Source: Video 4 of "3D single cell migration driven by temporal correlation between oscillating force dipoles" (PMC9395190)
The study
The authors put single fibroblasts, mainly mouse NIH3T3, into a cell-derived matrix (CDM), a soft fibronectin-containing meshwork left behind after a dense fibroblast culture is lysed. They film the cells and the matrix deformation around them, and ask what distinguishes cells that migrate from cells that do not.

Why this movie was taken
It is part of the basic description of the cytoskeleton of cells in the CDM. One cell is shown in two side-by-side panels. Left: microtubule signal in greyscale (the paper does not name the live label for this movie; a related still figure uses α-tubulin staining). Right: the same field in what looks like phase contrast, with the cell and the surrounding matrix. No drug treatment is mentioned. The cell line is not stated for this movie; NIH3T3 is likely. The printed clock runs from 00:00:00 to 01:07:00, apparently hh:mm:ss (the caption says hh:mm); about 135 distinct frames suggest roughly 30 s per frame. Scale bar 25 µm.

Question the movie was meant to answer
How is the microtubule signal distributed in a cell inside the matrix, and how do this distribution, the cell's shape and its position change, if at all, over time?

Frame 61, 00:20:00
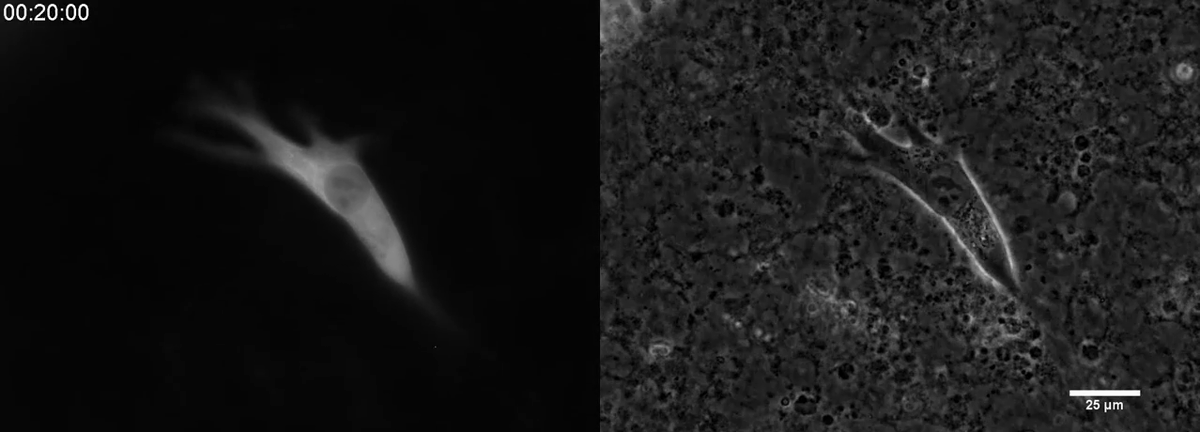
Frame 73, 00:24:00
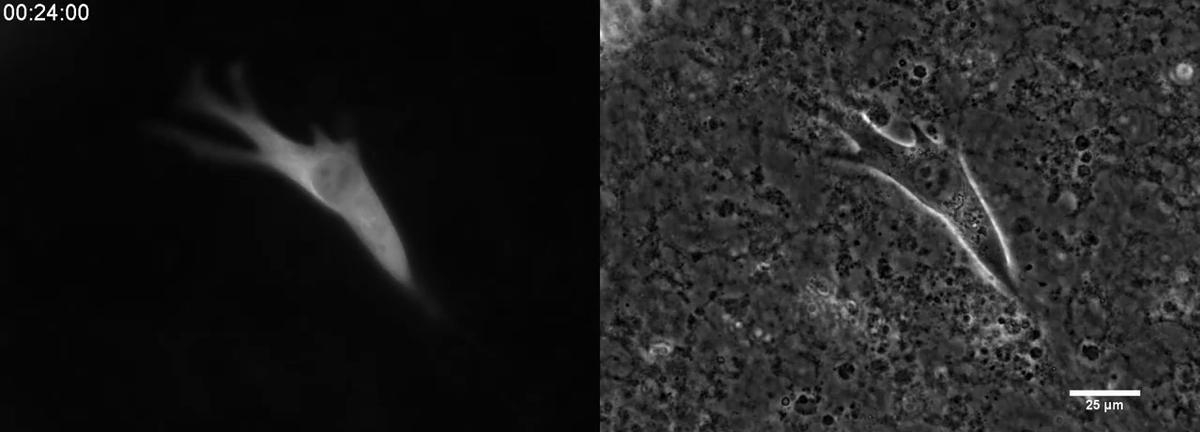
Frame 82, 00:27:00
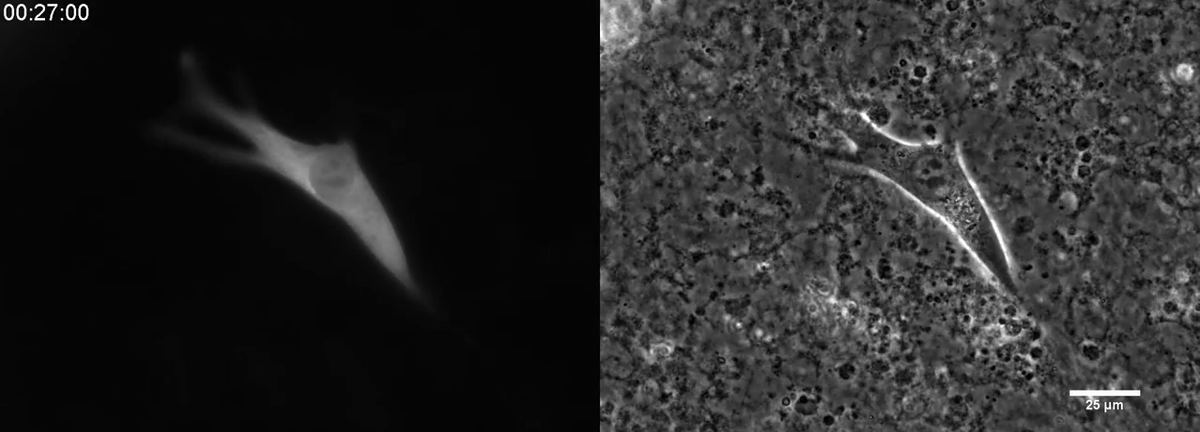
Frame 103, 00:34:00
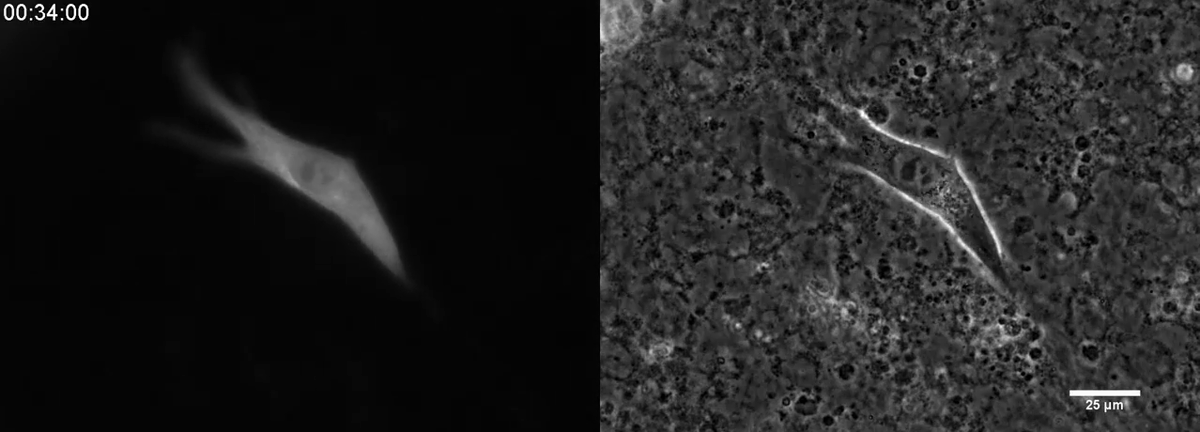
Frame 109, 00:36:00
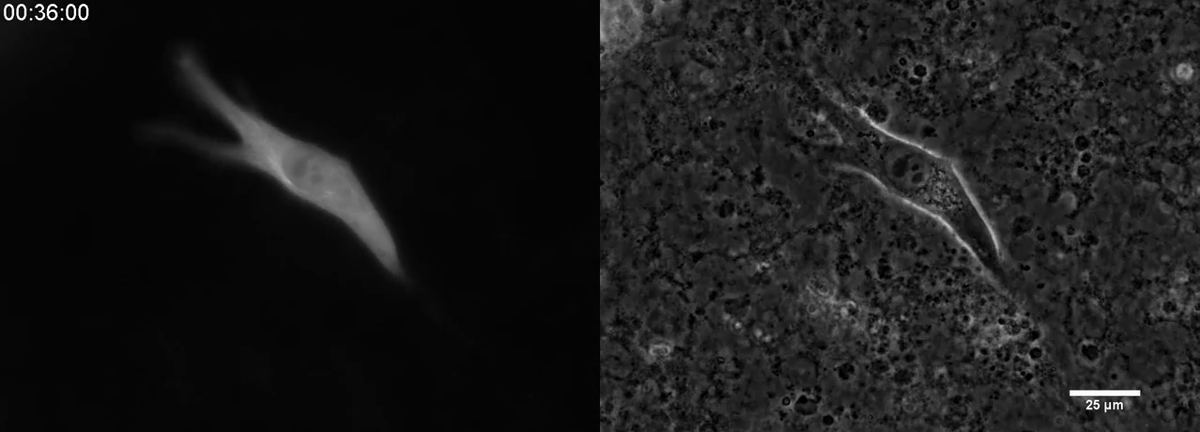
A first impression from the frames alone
The nucleus turns while it lies abreast of a fixed corner, in the sense expected if that side holds it back. Seen: a pointed corner, nearly stationary relative to the matrix, persists on the outer margin from about 17:00 to 32:30. Fast rotation starts when the nucleus comes level with it (about 21:00), while forward movement slows, and ends shortly before the corner draws in (by 34:00). The turn carries the nuclear surface on the corner side rearward and the opposite surface forward. A bright microtubule band becomes visible on that opposite flank during the same period. Inference: adhesion-linked cortex or actin cables at the corner may drag one side of the nucleus while forward pulling continues on the other, turning blocked translation into spin. The nucleus turns much farther than rolling over its small advance would give, so active flow or motor pulling is needed as well as passive drag. This gives a testable geometric cause for rotation.

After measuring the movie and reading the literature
Nucleus spins while passing a fixed cell corner
In one crawling fibroblast-like cell, the nucleus turned about two thirds of a full circle in ten minutes as its front half passed a nearly fixed corner of the cell edge, too fast for the corner merely to be holding one side back; whether the corner has anything to do with it is untested.

The tests that would show a cause could not be run: sense of spin against corner side in several cells, release of the corner, and imaging of actin, motors or adhesions. What follows is one event in one cell.

The cell crawls up and to the left through its matrix. Three nucleoli mark the orientation of the nucleus in both channels. Orientation hardly changes from 9 to 17 minutes, starts to turn at 18, turns about 245 degrees between 21 and 31, and then nearly stops. Two reference frames agree and synthetic turns are recovered. The turn is real and in the image plane.

A pointed corner on the outer margin shifts only about 3 µm between 17 and 32 minutes, and the nuclear surface on that side moves rearward, as the first reader said. Other details differ. At 21 minutes the corner is still 7 to 10 µm ahead of the nuclear centre; it is level only at 27 to 32, near the end. The fast turn therefore accompanies passage of the front half of the nucleus. The microtubule band on the opposite flank is weakest during the fast turn and stronger before and after it. Slowing at onset is uncertain: automatic tracking shows none until 25 minutes, while eye-placed centres allow a mild drop from 21.

Simple holding back is not enough. A fixed anchor can at most stop the surface it touches, yet that surface runs backward at about 1 to 3 µm/min (assumed radius 6.4 µm). Active force is needed, as the reader also suspected. Whether the corner organises it is undecided. In favour are the timing and the sense, which had even odds. Against are turning in the same sense before and after the passage, a blunt bulge abreast at 10 to 12 minutes with almost no spin, and corner-side texture that moves too slowly to drag the nucleus round. Ordinary active nuclear rotation that happens to coincide is at least as likely.

No nucleus could be followed in the five other movies opened. The source paper uses this movie for microtubule distribution; no passage returned or figure opened mentions nuclear rotation. The nearest paper opened reports Caco-2 nuclei turning at about 50 degrees per hour by actomyosin and cites fibroblasts and melanophores. What is left as new is a much faster burst in one cell migrating in 3D matrix, timed to a corner passage. It is a clear single example of a known behaviour with an untested geometric link.

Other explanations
1. Motor- or actomyosin-driven nuclear rotation that coincides with the corner: about 45%. For: same-sense turning before and after the passage; one event only; nuclear rotation known in other cells. Against: the 25°/min burst is seen only during the passage.

2. Passive tether at the corner turning blocked translation into spin, without active force: about 7%. For: sense, nearly fixed corner, a stall at 26-28 min, possibly mild slowing from 21 min on eye-placed centres. Against: the surface moves 1-3 µm/min backward past the anchor; slow translation at 41-44 min (0.26-0.5 µm/min) goes with only 0-5°/min spin.

3. Intrinsic chiral torque, a special case of rival 1, as in Caco-2 (clockwise) or HFF (counterclockwise): about 5%, untested because one cell cannot show a handedness bias and image handedness is not stated. For: all sizeable turns after 5 min are clockwise. Against: early frames (0-5 min) give small counterclockwise values in frame-to-frame tracking, and the turn is a burst.

4. Change in cell-body direction carrying the nucleus: about 2%. The outline swings far less than 245°.

5. Display or tracking artefact: about 1%. Two channels, two references and a synthetic control agree on the turn; the fluorescence channel alone differs by up to about 55° at 30 min where the nucleus is low in contrast.

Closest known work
Nearest paper opened: PMC12387757 (passages read). Isolated Caco-2 nuclei rotate clockwise at about 50°/h for more than 8 h, driven by dorsal concentric actomyosin. Same: in-plane rotation of the nucleus in an isolated cell. Differs: round, non-migrating epithelial cells with slow steady turning; here one cell migrating in a 3D matrix, with a burst of about 1500°/h for 10 min. It cites rotation in human foreskin fibroblasts and zebrafish melanophores. Left as new: only a fast burst during 3D migration, timed to passage of an edge corner, in one cell.

Abstracts only: PMC12582641 (stress fibres roll the keratocyte cell body); PMC11338266 and PMC6627020 (nuclear dynamics in 3D confinement, no spin mentioned in the text shown); PMC9179490 (centrosome position in Dictyostelium).

From memory, leads only: dynein- and actomyosin-driven nuclear rotation in NIH3T3 and other fibroblasts. Checks did not return such papers, so the search does not establish novelty.

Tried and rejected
- Frame-to-frame rotation underestimated the total (215° against a direct 264-288° at 32 min, from 20 min), so replaced by registration to two references.
- Sharpest-corner detection jumped to another protrusion at 24 min; the extreme point in a fixed box was used instead. Outside about 16-32 and 40-43 min that point is a rounded edge.
- Spin leading the slowdown by about 4 min: withdrawn as a firm claim, since eye-placed centres suggest mild slowing from 21 min.
- Microtubule band only after the spin: corrected, since a similar ratio is present at 18-20 min.
- Cortical flow as driver: the texture speed measured is too low.
- Zooms of videos 7 and 9: dark spots but no nucleus that could be followed.

